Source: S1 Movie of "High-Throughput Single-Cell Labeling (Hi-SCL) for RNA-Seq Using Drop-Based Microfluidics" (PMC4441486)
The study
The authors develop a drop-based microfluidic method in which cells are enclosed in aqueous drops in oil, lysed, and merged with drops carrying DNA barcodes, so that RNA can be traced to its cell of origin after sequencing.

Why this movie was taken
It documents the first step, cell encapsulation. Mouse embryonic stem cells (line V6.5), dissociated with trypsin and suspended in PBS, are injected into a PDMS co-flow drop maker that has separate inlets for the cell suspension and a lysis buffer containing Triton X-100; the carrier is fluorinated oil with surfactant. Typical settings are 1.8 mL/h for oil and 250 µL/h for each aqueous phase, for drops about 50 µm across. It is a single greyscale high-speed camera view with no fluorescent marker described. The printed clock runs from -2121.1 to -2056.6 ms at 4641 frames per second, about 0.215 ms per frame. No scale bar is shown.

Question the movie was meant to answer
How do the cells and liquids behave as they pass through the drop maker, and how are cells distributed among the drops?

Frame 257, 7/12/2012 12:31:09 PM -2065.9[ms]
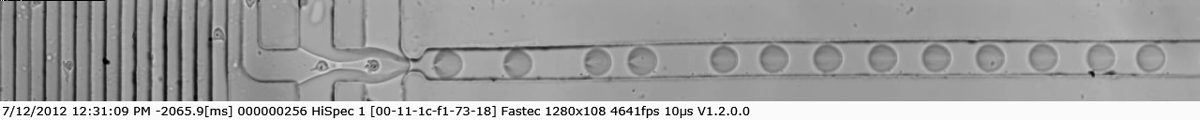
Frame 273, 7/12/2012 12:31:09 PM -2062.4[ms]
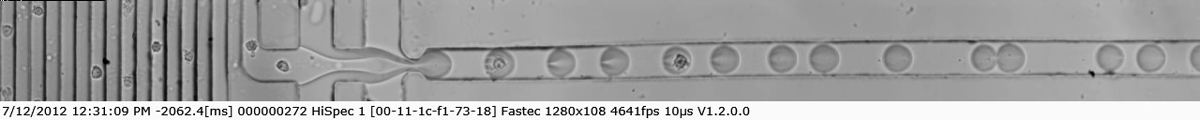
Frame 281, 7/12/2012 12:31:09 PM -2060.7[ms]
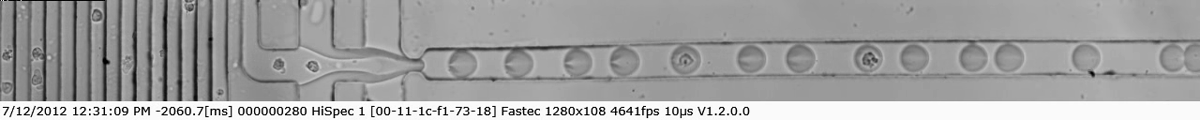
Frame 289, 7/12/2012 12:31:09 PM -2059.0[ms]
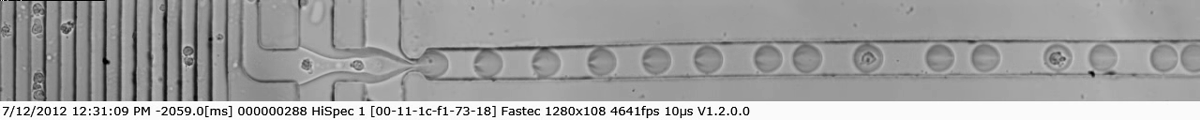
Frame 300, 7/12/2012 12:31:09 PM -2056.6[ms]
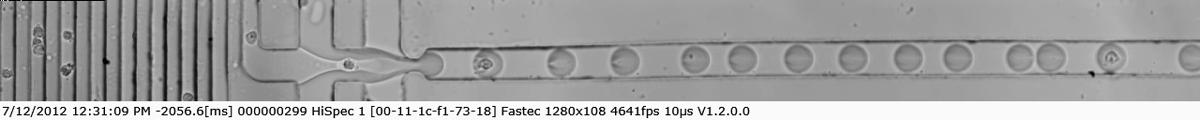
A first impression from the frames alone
The drop train amplifies its own irregularity: wide gaps widen while narrow gaps close. Across frames 257, 265 and 273, a wide gap keeps growing (very roughly 85, 92, then 103 pixels in the contact sheets) while the narrow gap behind it shrinks (about 46, 35, then 27) until the drops overlap. Earlier empty drops (frames 35-60) and the drop ahead of the pale ringed body (frames 209-231) behave similarly. A drop with a wide gap ahead tends to lose ground and be caught by its follower, whether or not it holds a cell. The notes explain the first case by one enlarged, slow drop, but repetition in empty drops suggests that timing errors are converted into pairing. Hydrodynamic interaction between drops or small size differences could cause this. Pairing matters because prolonged contact challenges surfactant protection and disturbs later one-to-one merging with barcode drops.

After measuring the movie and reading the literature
Slightly bigger drops lag; smaller followers catch up
Gaps between drops do widen and close as they travel, but which way each gap goes follows which neighbour is slightly larger (73 of 73 separated pairs with a measurable size difference), so there is no sign that the train feeds on its own irregularity.

What could not be tested comes first. No experiment here changed drop size or spacing on purpose, there is one encapsulation movie of 65 ms, and channel depth and pinch-off timing were not measured. The conclusion is therefore an association, though a tight one.

The first reader's examples are real. The named wide gap grows from 81.9 to 99.6 px over frames 257-273 while the gap behind shrinks from 44.6 to 26.2, and two earlier cases behave alike. Gap spread rises from 5.8 to 15.1 px along the outlet. The general rule is weaker: of 19 initially wide gaps, 14 widened and 5 narrowed.

What sorts them is drop size. In 73 of 73 separated pairs with a measurable radius difference, the gap opened when the follower was larger and closed when it was smaller, relative to the typical pair; restoring the enlarged drop and near-contact pairs gives 78 of 79. Size alone explains 95.5% of gap change in 108 pairs, against 47% for the starting gap; both together give 95.7%. Trained on one half of the movie, size predicts the other at R2 0.961 and 0.943, and adding the gap gives no useful gain. Growth does not accelerate (slope 1.003 +/- 0.030), and a drop does not slow as its own gap opens. In the named case the caught drop has radius 14.57, against 13.90 and 13.82 for its neighbours.

Several results cut the other way. Including the enlarged drop and near-contact pairs lowers size R2 to 0.853. Small gap terms survive in some regressions, and in 35 size-matched pairs the starting gap still correlates with growth after size is removed (r 0.42). Closing slowed in 8 of 8 closing pairs, so speeds are not perfectly constant at close range. A minor neighbour interaction is possible; at close range it would damp pairing.

In S2, 14 of 14 small-drop tracks beat the median large-drop speed. Cargo showed no clear effect in 13 cell-bearing drops. That larger drops sit in slower oil near the walls is inference.

The source paper's figures 1-3, S1 File text and the passages read do not discuss outlet spacing. The principle is already in print: PMC9995457 says small drops catch large ones through size and velocity difference. What remains is a clean measurement at differences of a few percent. Drop fusion, surfactant failure and barcode pairing were not examined.

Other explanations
1. Gap feedback as main cause (first reader): about 3%. For: gap correlates with growth (R2 0.47) and residual gap terms above. Against: 5 of 19 wide gaps narrowed; no out-of-sample gain over size; growth linear; within-drop effect nil.

2. Minor neighbour interaction: about 40% that some small term exists. For: the residual gap terms and closing that slows in 8 of 8 pairs. Against: residual SD after size is only 1.8 px, and residual against initial gap is r = 0.17, p 0.07 in 108 pairs. The close-range part would oppose amplification.

3. Cell cargo as an independent brake: under 5% for a large effect; 13 cell-bearing drops, residual 0.04 px/frame. Cell-bearing drops averaged slightly larger (14.41 against 14.32), and the first model gave a weak cell term (z -2.0).

4. Channel geometry or pump pulsation: under 3% for relative motion; the common speed (SD 0.30) was subtracted. It may explain part of the slowing of closure.

5. Radius misread: unlikely. Measured with neighbours at least 36 px away; halves agree. Exposure blur (10 us, about 1 px) would make faster drops look larger, the opposite sign (inference).

6. Pinch-off timing sets both size and early gap: not testable cleanly; radius correlates with gap ahead (0.46) and behind (-0.56) at x=480, but those gaps already contain lag.

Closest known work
Nearest: PMC9995457 (Self-synchronization of reinjected droplets, 2023; opened): 'due to their difference in droplet size and velocity, the small droplet can gradually catch up with the large droplet downstream'. Same: small follower catches large leader. Differs: deliberate 35 and 65 um drops; here differences of a few percent arise unplanned. What is left as new is only the measurement at that small scale, not the principle.

PMC11359384 (interdigitated-electrode merger, 2024; opened): larger front-rear size difference gives more speed difference; polydispersity leaves larger gaps in some pairs.

Source PMC4441486 (passages read): shows size-mismatched pairs in S2 without analysing them.

Searches for hydrodynamic instability of droplet trains gave no direct match; 'phonons' in droplet crystals is a lead from memory, not opened.

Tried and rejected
First regression, uncorrected for common flow fluctuation and including a mis-fitted enlarged drop (fitted 14.1 px, about 15.8 px in frames 15-24), gave gaps the larger role: R2 0.715 from gaps, 0.727 with size. Radius binned over all windows was not monotonic (below 14.1: +0.08; 14.1-14.25: +0.24); the lowest bin holds that enlarged drop and its follower, and the other 7 drops below 14.1 are all fast, +0.39 to +0.59 as listed. A within-drop test including contact windows gave gap ahead +0.0215 (z 2.0), opposite in sign to the claim. A matched-size r of 0.91 leaned on the enlarged drop; without it 0.53. A check failed on syntax; a check requested a paper not in the collection.

